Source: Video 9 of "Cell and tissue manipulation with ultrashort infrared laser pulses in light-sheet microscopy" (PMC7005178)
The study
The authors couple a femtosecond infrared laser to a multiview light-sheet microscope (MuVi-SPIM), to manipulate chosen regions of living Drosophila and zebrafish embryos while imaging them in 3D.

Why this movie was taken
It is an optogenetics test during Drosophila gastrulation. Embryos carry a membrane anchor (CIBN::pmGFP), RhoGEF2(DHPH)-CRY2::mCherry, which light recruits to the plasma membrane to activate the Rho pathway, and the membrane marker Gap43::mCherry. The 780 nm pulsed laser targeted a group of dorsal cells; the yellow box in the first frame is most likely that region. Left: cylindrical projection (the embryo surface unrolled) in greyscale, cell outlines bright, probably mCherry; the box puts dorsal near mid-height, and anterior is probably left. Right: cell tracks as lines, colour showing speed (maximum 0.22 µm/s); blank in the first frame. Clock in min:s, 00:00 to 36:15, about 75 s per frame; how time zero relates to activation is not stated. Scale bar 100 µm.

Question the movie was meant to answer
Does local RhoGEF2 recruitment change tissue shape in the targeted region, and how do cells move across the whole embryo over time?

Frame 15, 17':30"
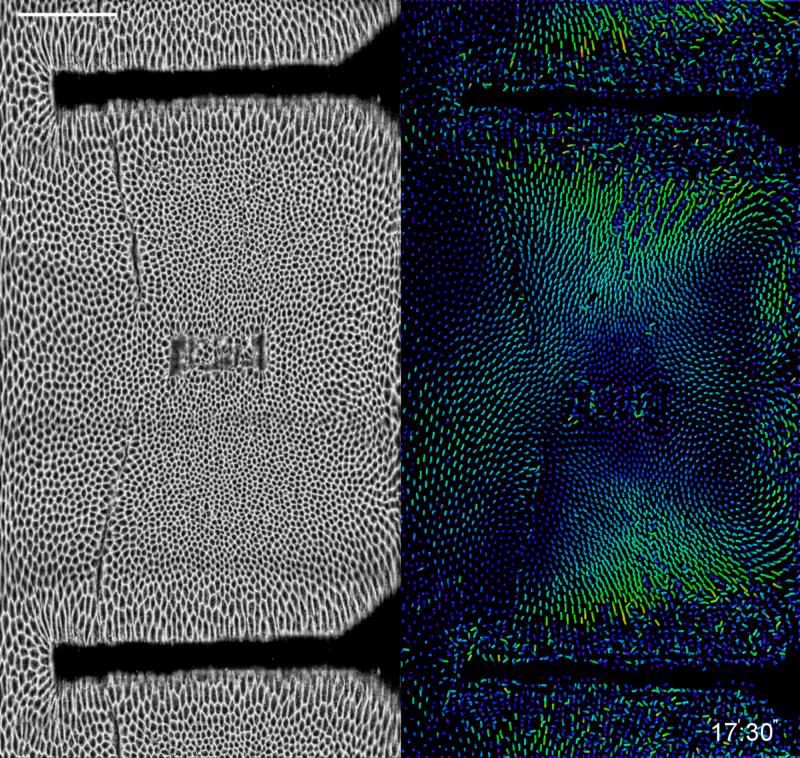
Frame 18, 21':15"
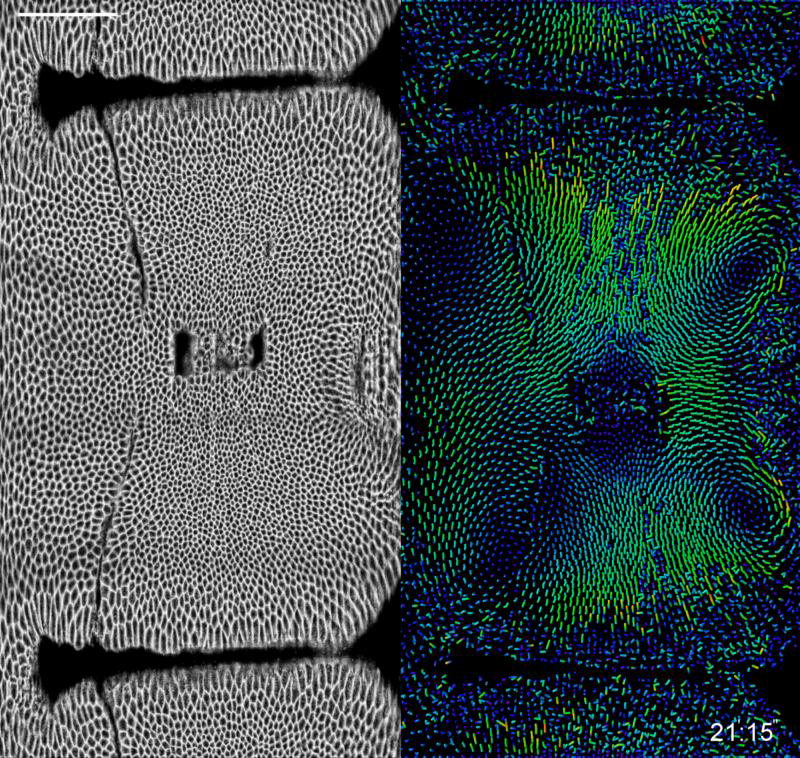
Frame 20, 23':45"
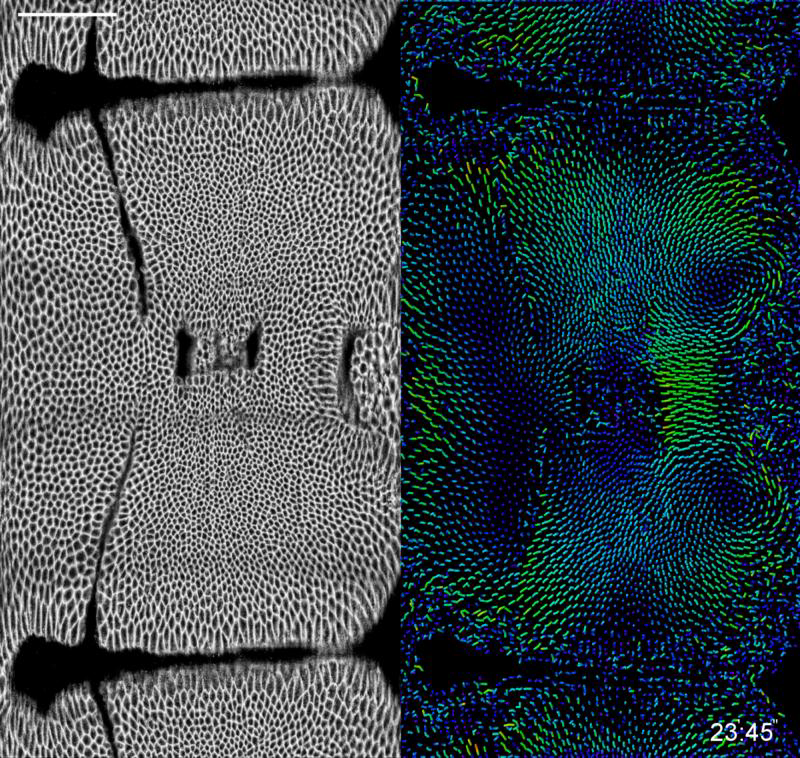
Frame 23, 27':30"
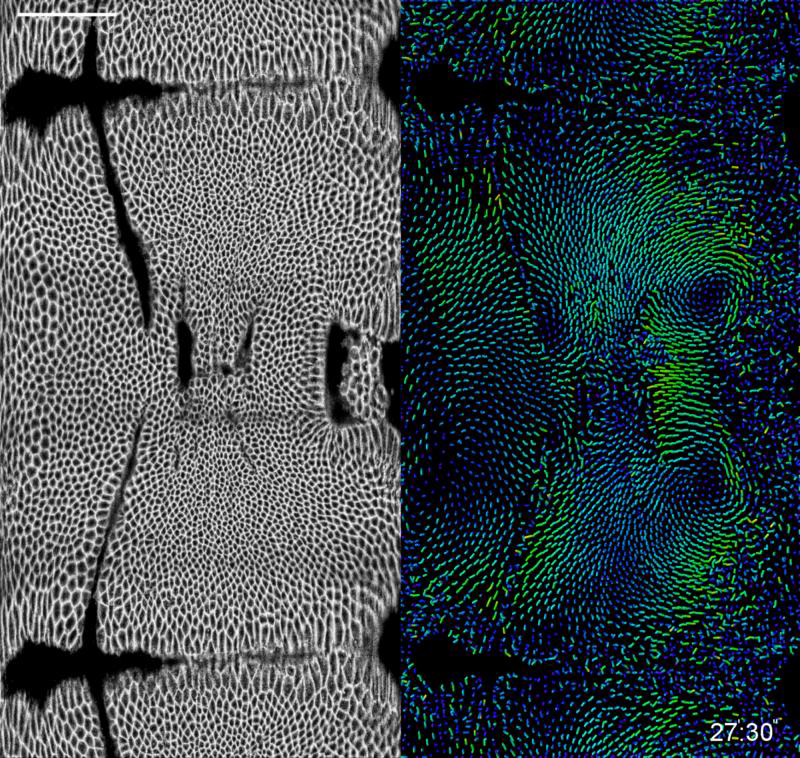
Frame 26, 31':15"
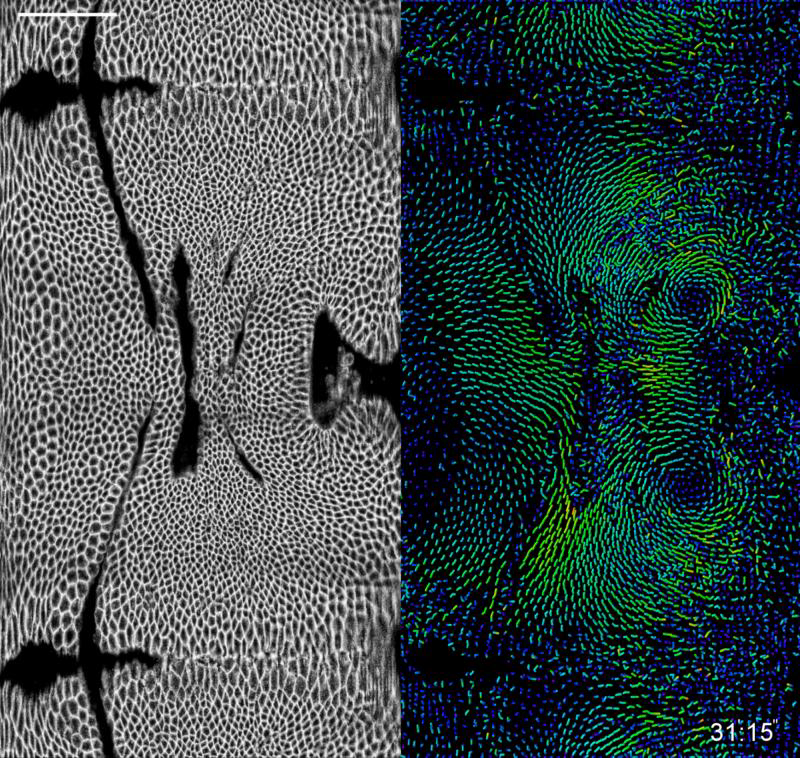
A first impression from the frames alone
Ordered epithelium replaces the crumpled patch within a few frames and leaves a small dark pucker, like a closing front over sunken cells. Seen: at 23:45 the area between the slits is still mostly crumpled. By 25:00 a scalloped row of normal polygons borders it on one lateral side, and by 26:15-27:30 the crumpled area has shrunk toward a small dark spot. My notes measured the surface enclosed by neighbouring cells falling to about 70% of its start by then. Inference: simple relaxation of the same cells should give the area back, whereas neighbours sliding in and meeting at a pucker would leave the area reduced, as measured. That would make it wound-like or extrusion-like resealing over Rho-activated cells. Compression by axial flow could also reduce the area, so both may contribute.

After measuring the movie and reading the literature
Light-sunken fly tissue partly reappears, not sealed over
In one fly embryo, a patch of surface made to sink with light partly regains visible cell outlines while the cells on its two sides move away rather than inward, so the sides are not closing over it; whether the same cells rise back up could not be tested.

Light was used to recruit RhoGEF2 in a rectangle of dorsal cells, which sank. The first reader saw order return between two dark slits at 23:45-27:30, with less area than before, and proposed a wound-like front of neighbours closing over the sunken cells.

What cannot be tested comes first. Whether the cells seen at the end are the original ones needs lineages and depth sections. Only 4 of 20 patch cells could be linked from frame 20 to 24, and the movie has no depth view. Resurfacing of the same cells is therefore an inference.

The visual change is there, but automated measures show it is modest: detected cells in the core go from 13 at frame 20 to 16 at frame 23, against 28 at the start, and the core stays harder to track than its surroundings. The loss of area is clearer. A ring of tissue just outside the box holds 0.70 of its starting area at frame 20 and 0.63 at frame 23, while 4 of 4 control regions grew. Two details differ from the reader's account: the scalloped lower row is present by frames 17-19, and the dark spot lasts only three frames.

The closing-front reading fails for the lateral sides. Cells there move away from the patch, and the ring grows taller while narrowing only head to tail. Over frames 17-26, linked cells crossed the lateral box edges 4 times inward and 10 times outward. The same method counted 37 inward and 0 outward crossings on the axial sides, so it can detect inflow. The reader's argument that relaxation must restore area does not hold, because axial compression can account for the loss.

The most likely account is partial relaxation of the depression, seen through a projection of fixed depth, together with axial compression. The paper's section at 6 min shows a shallow dip of intact columnar cells. The two end slits persist and lengthen into transverse grooves, and cells visible in the ring remain far below the original 156, partly through undercounting. The ends probably stay folded; burial of end cells is not directly seen.

The source paper already states that this furrow disappeared within 30 min, citing this movie. PMC7717907, opened, reports recovery within 4 min of stopping activation, reversal of 4/5 dorsal furrows, and cells that stay invaginated, sometimes at dorsal transverse fold sites. What remains new is the direction of neighbour motion in one embryo. Movies 8 and 4 use other perturbations, so it cannot be repeated. The finding is an expected reversal with a misread mechanism.

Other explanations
1. Lateral neighbours sliding in to reseal (reader's claim). For: smaller ring, dark spot, 4 inward crossings. Against: 10 outward crossings, lateral divergence, taller ring, early scallops, transient spot. About 8%.
2. Axial neighbours supplying or covering the patch. For: 37 inward crossings of axial lines, 0 out; fewer cells visible than at the start. Against: both slits still bound the patch while polygons appear between them. These lines lie outside the slits, so the count shows convergence, not entry into the patch. About 12% as cause of the ordered middle; likely a contributor to burying the ends, untested in depth.
3. Change in sampled depth or rendering only, without tissue relaxation. For: automated order barely changes and appearance depends on the projected shell. Against: surroundings stay sharp, correlation about 0.8. About 10%.
4. Extrusion or death. No debris seen, no depth view; cannot be excluded from this movie. About 5%.

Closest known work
Nearest: PMC7717907 (opened), optogenetic Rho1 activation in the Drosophila embryo. Same: ectopic dorsal or ventral furrows recover within 4 min of stopping activation, 4/5 dorsal furrows reverted, cells return to pre-activation positions and expand their apices, and some dorsal cells stay invaginated, sometimes where dorsal transverse folds form. Differs: LOV probe, local confocal view, no whole-embryo flow. Left as new: only the measurement here that lateral neighbours diverge while axial ones converge during recovery, n = 1 embryo.
PMC6006163 (opened): same RhoGEF2-CRY2 tool; boxed dorsal cells constrict and ingress within about 6 min; CRY2 reversal half-time about 5 min. Differs: passages read cover formation.
Abstracts only, not opened: PMC8896829 (relaxation of early mesoderm folding), PMC12527943 and PMC12527948 (compression and folding in fly gastrulation).

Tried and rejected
A check gave no output and was replaced by a check. Strip phase correlation was noisy. Back-tracking through crumpled frames uses smoothed flow and is not identity. A strict ordered-cell detector failed its positive control (25 cells where the looser one found 156 at f1; 1-2 in the ordered lateral controls), so its counts and its crossing test are not used. The looser detector was then used for one-step crossings with an axial positive control.

